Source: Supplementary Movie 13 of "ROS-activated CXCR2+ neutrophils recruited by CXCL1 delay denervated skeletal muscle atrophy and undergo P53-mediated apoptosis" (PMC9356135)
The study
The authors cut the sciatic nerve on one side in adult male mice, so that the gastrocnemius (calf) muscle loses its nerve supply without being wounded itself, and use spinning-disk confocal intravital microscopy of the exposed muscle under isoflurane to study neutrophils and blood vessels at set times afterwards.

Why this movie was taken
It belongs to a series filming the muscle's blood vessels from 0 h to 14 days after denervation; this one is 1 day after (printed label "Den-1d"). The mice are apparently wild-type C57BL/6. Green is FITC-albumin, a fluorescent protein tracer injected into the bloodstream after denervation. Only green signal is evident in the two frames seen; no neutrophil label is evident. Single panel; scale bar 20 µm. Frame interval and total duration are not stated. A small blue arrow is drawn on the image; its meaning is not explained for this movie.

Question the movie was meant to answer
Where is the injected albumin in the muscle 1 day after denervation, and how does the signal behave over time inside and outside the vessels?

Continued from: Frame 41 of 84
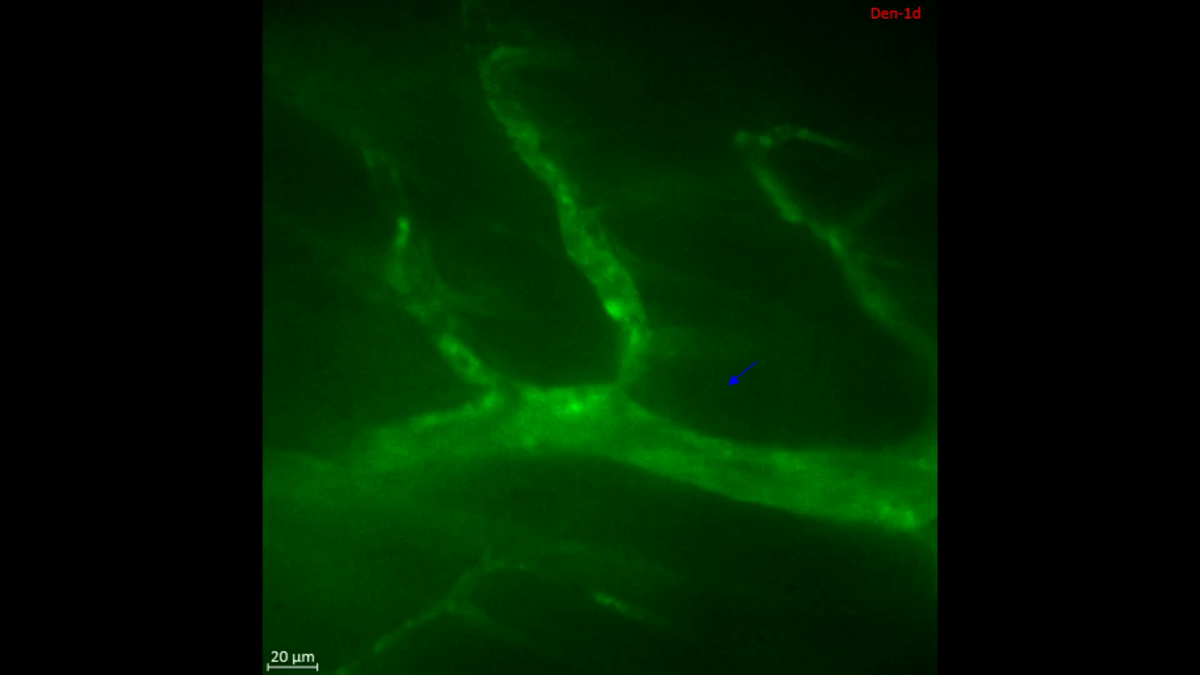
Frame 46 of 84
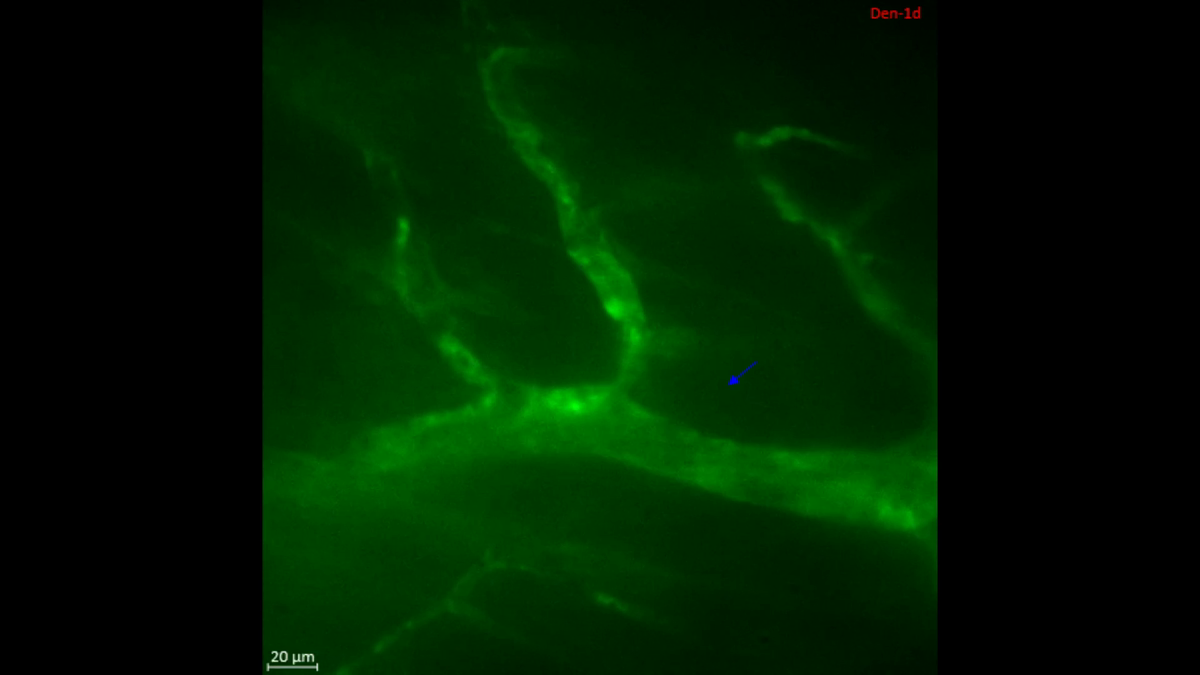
Blood cells have probably displaced some plasma from the junction, separating two pools of albumin there. The tracer that had filled the lumen across the junction falls early in the interval and stays low, while the cluster along the upper margin remains bright. A pool that outlasts the plasma beside it is best explained by albumin held on or in wall cells. Farther along the limb below the arrow, a broad plasma patch forms late across much of the lumen, so the wide vessel is still exchanging its contents.

In the hairpin capillary, the dark stretch reaches the bend and dims the first part of the arm beyond it, while the beads behind merge into a continuous thread. The cells have therefore kept moving one way, from the thread into the bend, with plasma following. The lower middle branch refills above its fixed compact cluster, again reversibly, and a new dark spot appears at the upstream end of that stretch.

The haze beside that branch keeps its extent and the muscle at the arrow stays dark, so the plasma lost from the junction has not visibly leaked out.

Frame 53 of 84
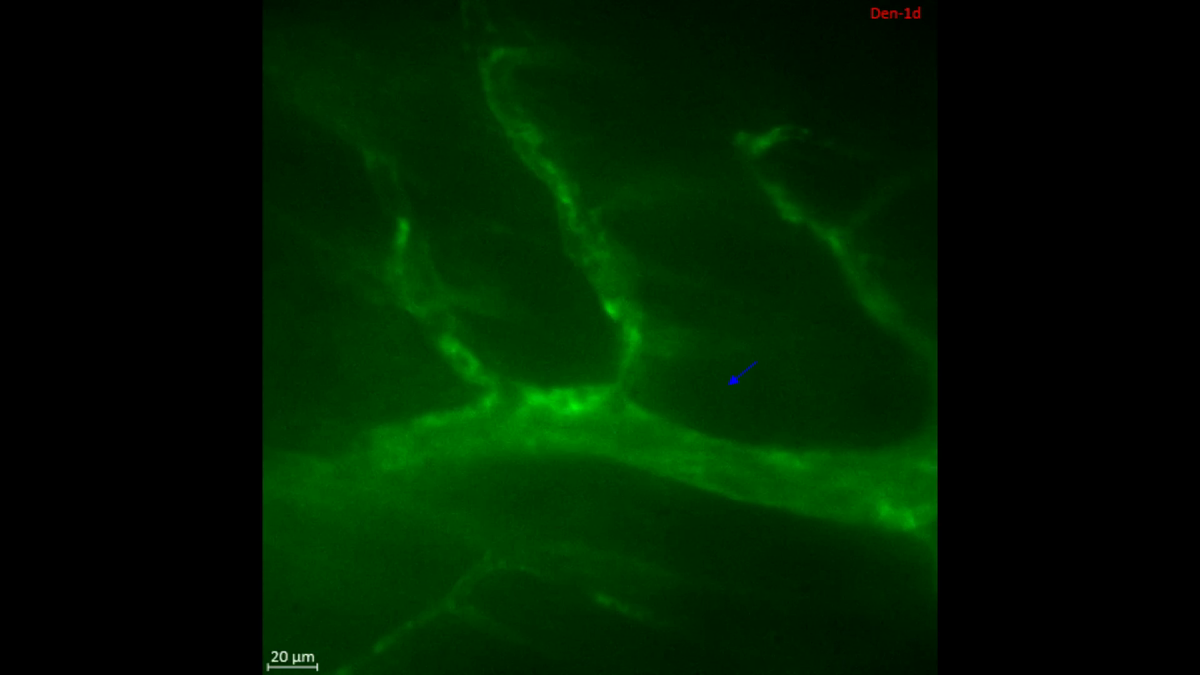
Blood cells are passing down the lower middle branch toward the wide vessel, and the wall there still shows no leak. A dark gap travels about 25 µm along the branch toward the compact cluster between frames 46 and 51, then the whole stretch loses about a quarter of its signal at the end. The cluster keeps its place but looks smaller and about a fifth dimmer, so some of its earlier brightness probably came from plasma beside it, with wall-associated albumin as the likely remainder. Flow from the branch into the wide vessel is what a venule would receive, so that identity is now better supported.

In the hairpin capillary, the thread is cut to a blunt-ended stub while the middle branch is still full, then fades to a few faint beads. Its dark front advances from the far end toward the bend by roughly 12 µm in each of the last two steps, so cells are again entering from the far end. The order differs between the two vessels, as separate plasma-cell exchange would produce.

Plasma patches keep turning over in the wide vessel's limb, whereas its upper-margin patch persists. The branch loses tracer without the neighbouring haze spreading or the muscle at the arrow brightening.

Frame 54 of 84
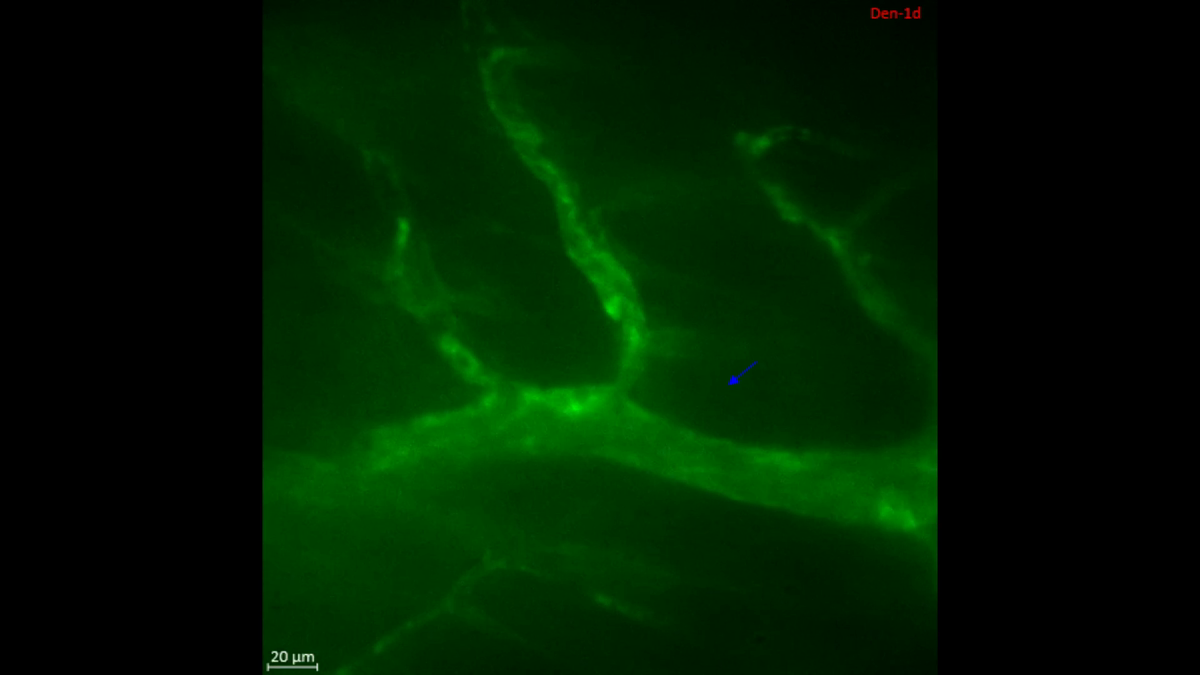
The lower middle branch refills with albumin within one frame, so its dimming was a reversible change of contents, and its wall has not lost protein. Tracer again spans the stretch above the compact cluster, with a crisp edge on the side facing the arrow, and the neck down to the wide vessel broadens. Plasma following a run of blood cells would do this. The left branch and the fine vessels beneath the wide vessel do not change in this step, so a focus shift is unlikely to be the cause. In the hairpin capillary, the dark front creeps on toward the bend and a faint thread returns behind it at the far end.

The compact cluster stays at the same wall site but looks larger as the branch refills, supporting a wall-associated core with plasma adding to its apparent size. The junction cluster also holds, while fainter patches rearrange in the wide vessel.

The haze beside the branch does not spread and the muscle at the arrow stays dark, so refilling brings no detectable leak.

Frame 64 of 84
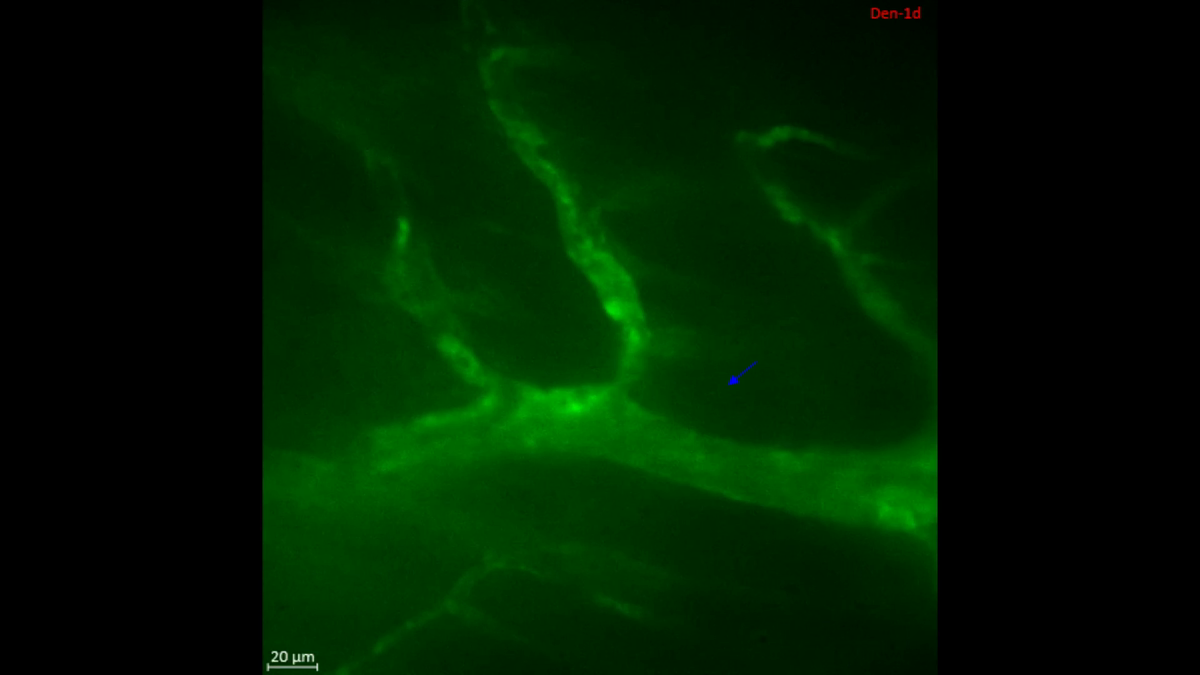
Plasma refills the thread of the hairpin capillary, while the other vessels keep their albumin inside. Tracer returns first at the far end and its edge advances toward the bend over several frames, as the spot at the bend dims. Cells ahead with plasma behind, moving from the thread into the bend, explain this. The earlier slug in the lower segment moved away from the bend, so one flow direction through the hairpin now accounts for both. A further small dark gap enters at the thread's far end as the interval closes.

The middle branch stays full except at frame 60, when its lower stretch and neck dim, the compact cluster loses about a tenth, and all recover by the next frame. A short run of blood cells probably passed again.

In the limb below the arrow, streaks give way to a broad plasma patch and then to more even tracer; its upper-margin patch fades but persists, so passing plasma probably added to its brightness.

The compact and junction clusters otherwise hold, the neighbouring haze does not spread and the muscle at the arrow stays dark, so this refilling brings no detectable leak.

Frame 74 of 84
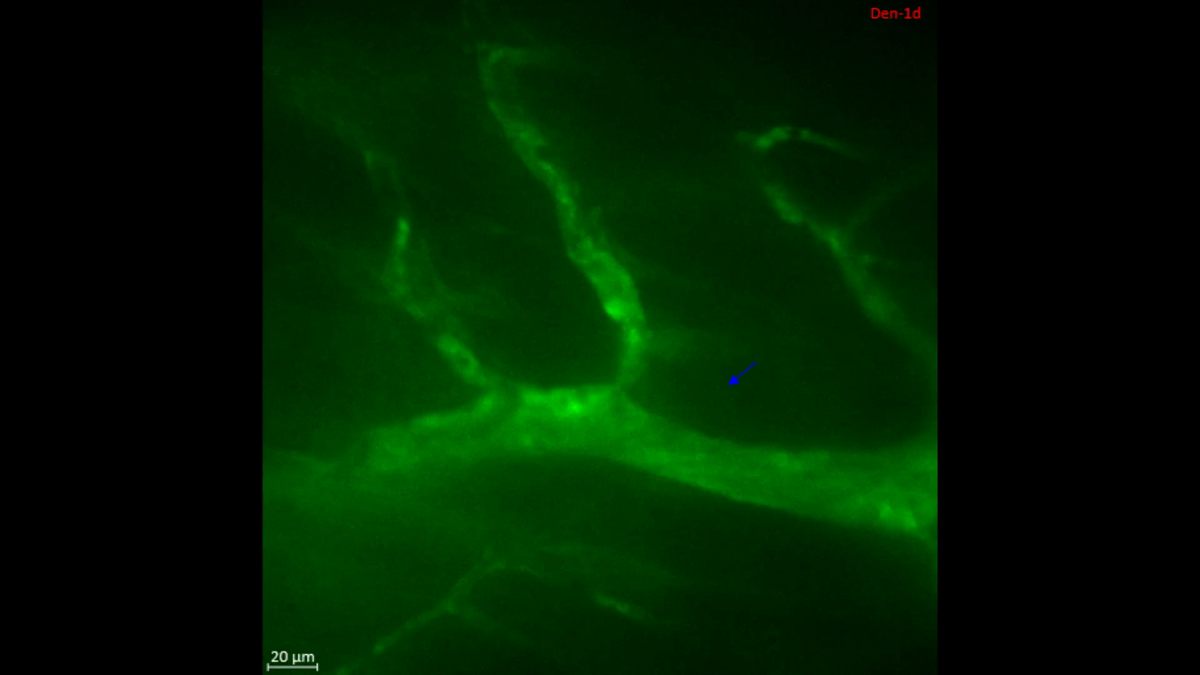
The wide vessel is still exchanging plasma and blood cells while its wall holds albumin in. Below the arrow, the limb's tracer evens out, breaks into lengthwise streaks, then fills brightly from the junction along the lower margin at the end of the interval. A plasma-rich stretch replacing packed red cells probably explains this. The middle branch barely changes meanwhile, which argues against a whole-field focus shift, although the left branch's upper part sharpens slightly.

The small bright spots at the limb's far lower edge keep their place and brightness while plasma around them comes and goes, so they remain good candidates for wall-associated albumin, with the junction and compact middle-branch clusters.

In the hairpin capillary, a small dark gap about the size of a single blood cell travels some 18 µm along the thread toward the bend, about 2-3 µm per new frame. Blood there is moving, but far more slowly than in the wide vessel, whose pattern is replaced every frame.

The haze beside the middle branch does not spread and the muscle at the arrow stays dark, so the fuller limb brings no detectable leak.

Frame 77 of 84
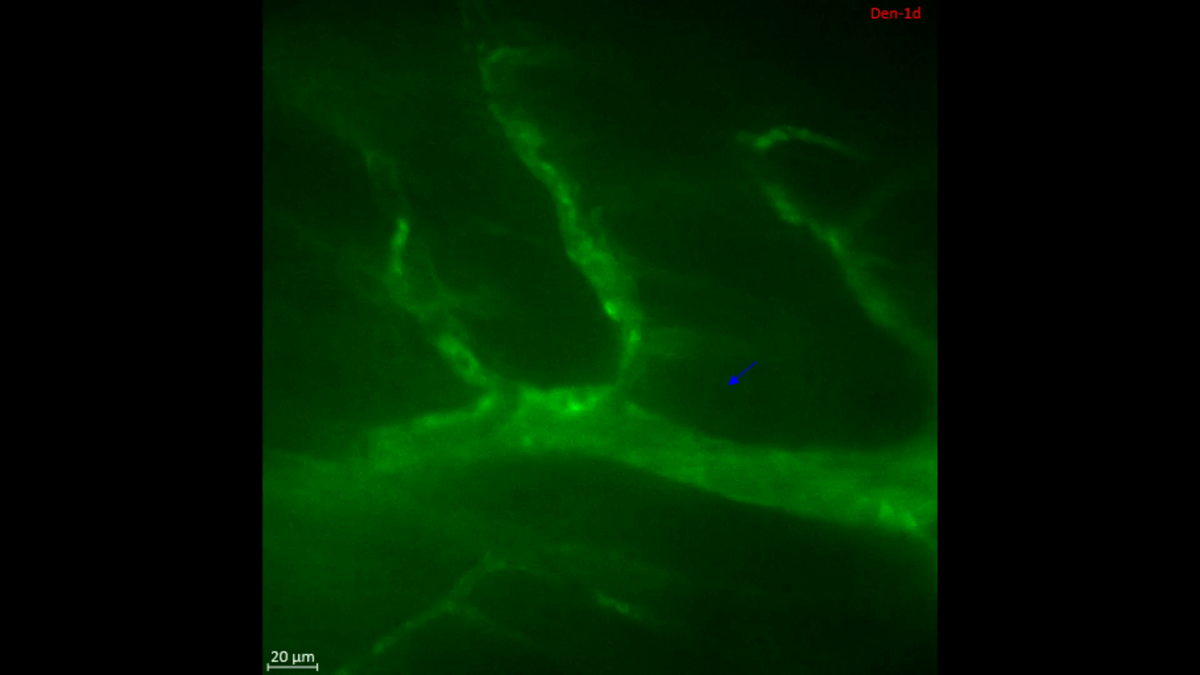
Blood cells probably enter the lower middle branch again, while the vessels keep their albumin inside. The branch stays full for most of the interval. At its end the lower stretch loses tracer on the side facing the arrow, the neck narrows, and the branch's upper end thins to an outline. The capillary's side branch had already faded a frame earlier, and the lower part of the left branch and the muscle's other vessels hold steady, so a tilt of the muscle is not needed to explain the dimming.

In the left branch's upper part, a strand of tracer grows down the outer margin, from about 10 to more than 20 µm long, beside a darker lumen. Plasma slipping past a group of blood cells along one wall would do this. In the hairpin capillary, the small dark gap moves about 3 µm farther toward the bend.

The wide vessel's bright lower margin had already faded beforehand, so its plasma was changing independently.

The compact cluster shrinks but stays at its wall site, and the junction cluster holds. The haze beside the branch does not advance, and the muscle at the arrow stays dark, so no leak is detectable.

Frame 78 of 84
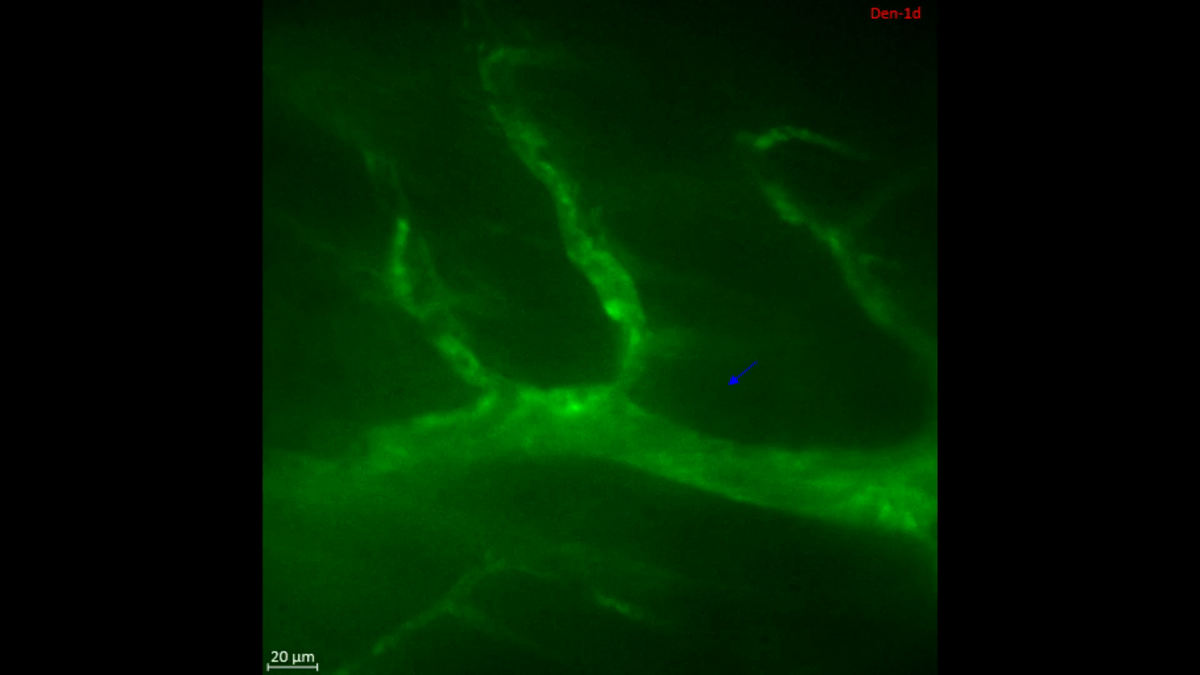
The lower middle branch regains its albumin within one frame, so its wall had not lost protein. Tracer again reaches a crisp edge on the side facing the arrow, the neck to the wide vessel broadens, and the compact cluster looks larger at the same site. Plasma following the blood cells through would do this. The branch's upper end stays an outline, so only part of the branch has refilled.

The left branch does not reverse with it. The strand of tracer along its outer margin brightens by about a tenth and grows to about 30 µm, advancing toward the junction beside a dark lumen. Plasma moving down past blood cells explains this better than focus, because the ring lower in the same branch keeps its sharpness. The strand's advance suggests that this branch, too, runs toward the wide vessel.

In the wide vessel's far limb, tracer forms new lengthwise streaks and spreads around the lower-edge cluster, fitting passing plasma. The haze beside the middle branch does not advance and the muscle at the arrow stays dark, so no leak is detectable.

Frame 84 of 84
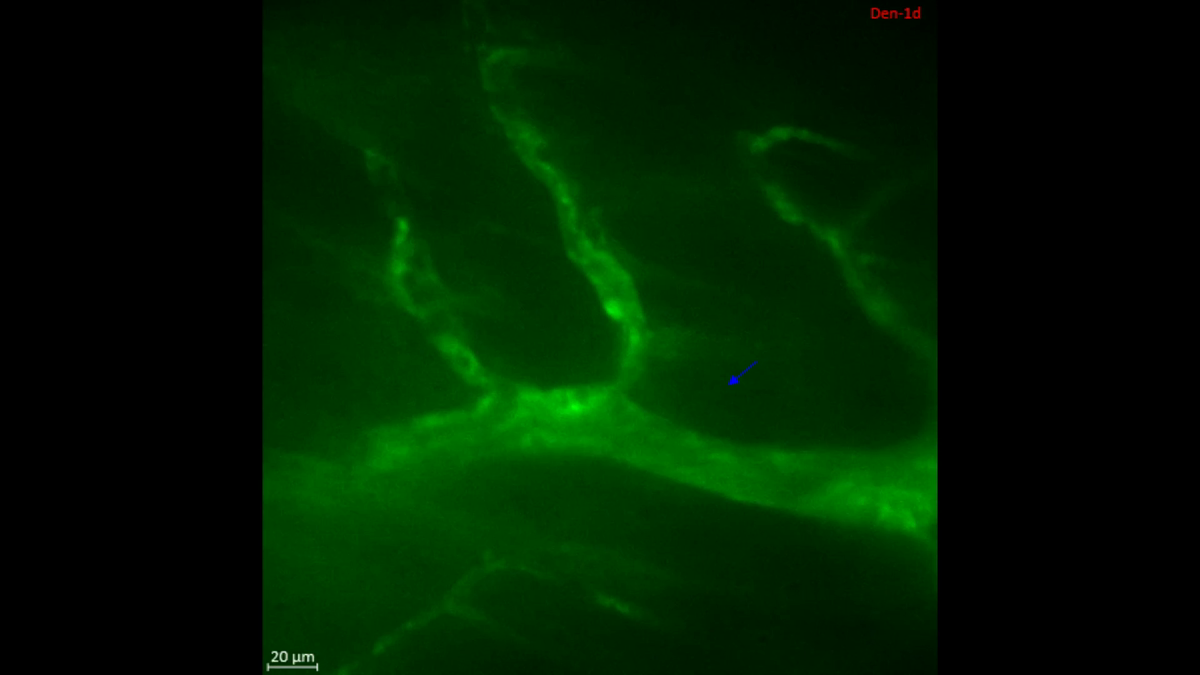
The wide vessel is still carrying blood past a wall that holds its albumin. In the limb below the arrow, tracer first evens out, then a brighter oblique band crosses the lumen (frame 82, repeated as 83) and gives way to a dimmer stretch beside a bright wedge at the far end. Plasma-rich blood alternating with packed red cells would do this, and the steady middle branch argues against a whole-field focus shift. The small bright spots at the limb's far lower edge stay put through this turnover, fitting a wall-associated core with passing plasma around it.

In the left branch's upper part, the strand of tracer along the outer margin lasts and reaches nearly 40 µm, curving around dark spots whose outlines become clearer. Plasma filling in around a group of slow or stuck blood cells probably explains this; no label shows whether they are red cells or leukocytes.

The haze beside the middle branch has not advanced and the muscle at the arrow is still dark. One day after denervation, these vessels show no progressive albumin leak during the movie, although its unknown duration could hide a slow one.

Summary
Endothelial cells lining this calf muscle's microvessels keep most FITC-albumin in the blood while blood cells, which exclude the tracer, pass through. The frame interval is unknown, and 24 of the 84 frames repeat the one before, so times are frame numbers. Flow speeds differ widely. In the wide vessel's limb below the arrow, plasma patches are replaced every new frame. In the hairpin capillary, dark gaps about the size of blood cells creep along the thread toward the bend: one moves about 8 µm in frames 2-36, another about 22 µm in frames 64-80, and longer cell trains cross faster (40-46, 50-64). Dark gaps in the middle branch travel toward the wide vessel (40-41, 46-51), so that vessel is probably a venule. The middle branch dims and refills within one new frame (37-38, 53-54, 60-61, 77-78) while other vessels mostly hold steady, so passing blood cells explain this better than tilt. Clusters at the junction and low in the middle branch outlast this turnover. Late on, a strand of tracer advances along the left branch's outer margin (74-84). The muscle at the arrow stays dark to frame 84.

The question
Largely answered for this field. One day after denervation, albumin lies mainly inside vessels, with some probably on or in their walls. Inside, the signal fluctuates reversibly as plasma and cells exchange (frames 24-28, 41, 53-54). Outside, the muscle at the arrow shows no upward trend and the haze beside the middle branch does not advance (compare frames 1, 28, 41, 64 and 84), so no progressive leak is detectable. Muscle just below the wide vessel brightens by about 3%, tracking the vessel's own brightness, so out-of-focus glow explains it better than leak. The movie cannot exclude a slow leak, albumin that escaped before filming (the haze could be some of it), or a leak balanced by drainage. The series' 0 h movie also shows tracer in vessels and fixed bright spots, but in another field and without an uninjured control, so what denervation changed remains open.

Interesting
Albumin clusters hold fixed wall sites while nearby plasma turns over, clearest at the junction (frames 41-46). They could be endothelial vesicles or perivascular macrophages taking up protein; in mouse skin, such macrophages reach across endothelial junctions and capture blood-borne macromolecules (PMC4961461). Fixed position is fairly sure; cell identity is a guess. Similar spots at 0 h suggest they need not result from denervation. CD31 and macrophage labels, with a tracer washout, would test it.

Blood cells creep through the hairpin capillary (frames 2-36, 64-80) while the wide vessel streams. In resting rat muscle about 85% of capillaries support continuous red-cell flow (PMC8087980), so this one may be nearly stalled by a leukocyte, lie on a low-pressure path, or be slowed by anaesthesia or lost sympathetic control. The motion is fairly sure; a denervation effect is speculative. Labelled red cells and neutrophils, a known frame interval and the opposite leg would test it.

A dark spot in the lower left branch, about 4 µm across and ringed by tracer, keeps its place throughout, and others appear higher up beside the late strand of tracer (78-84). They could be nuclei of wall cells or stuck leukocytes; denervated mouse muscle does recruit neutrophils (PMC13538589). Persistence of the lower spot is fairly sure; identity is open. Ly6G antibody and a nuclear dye would separate them.

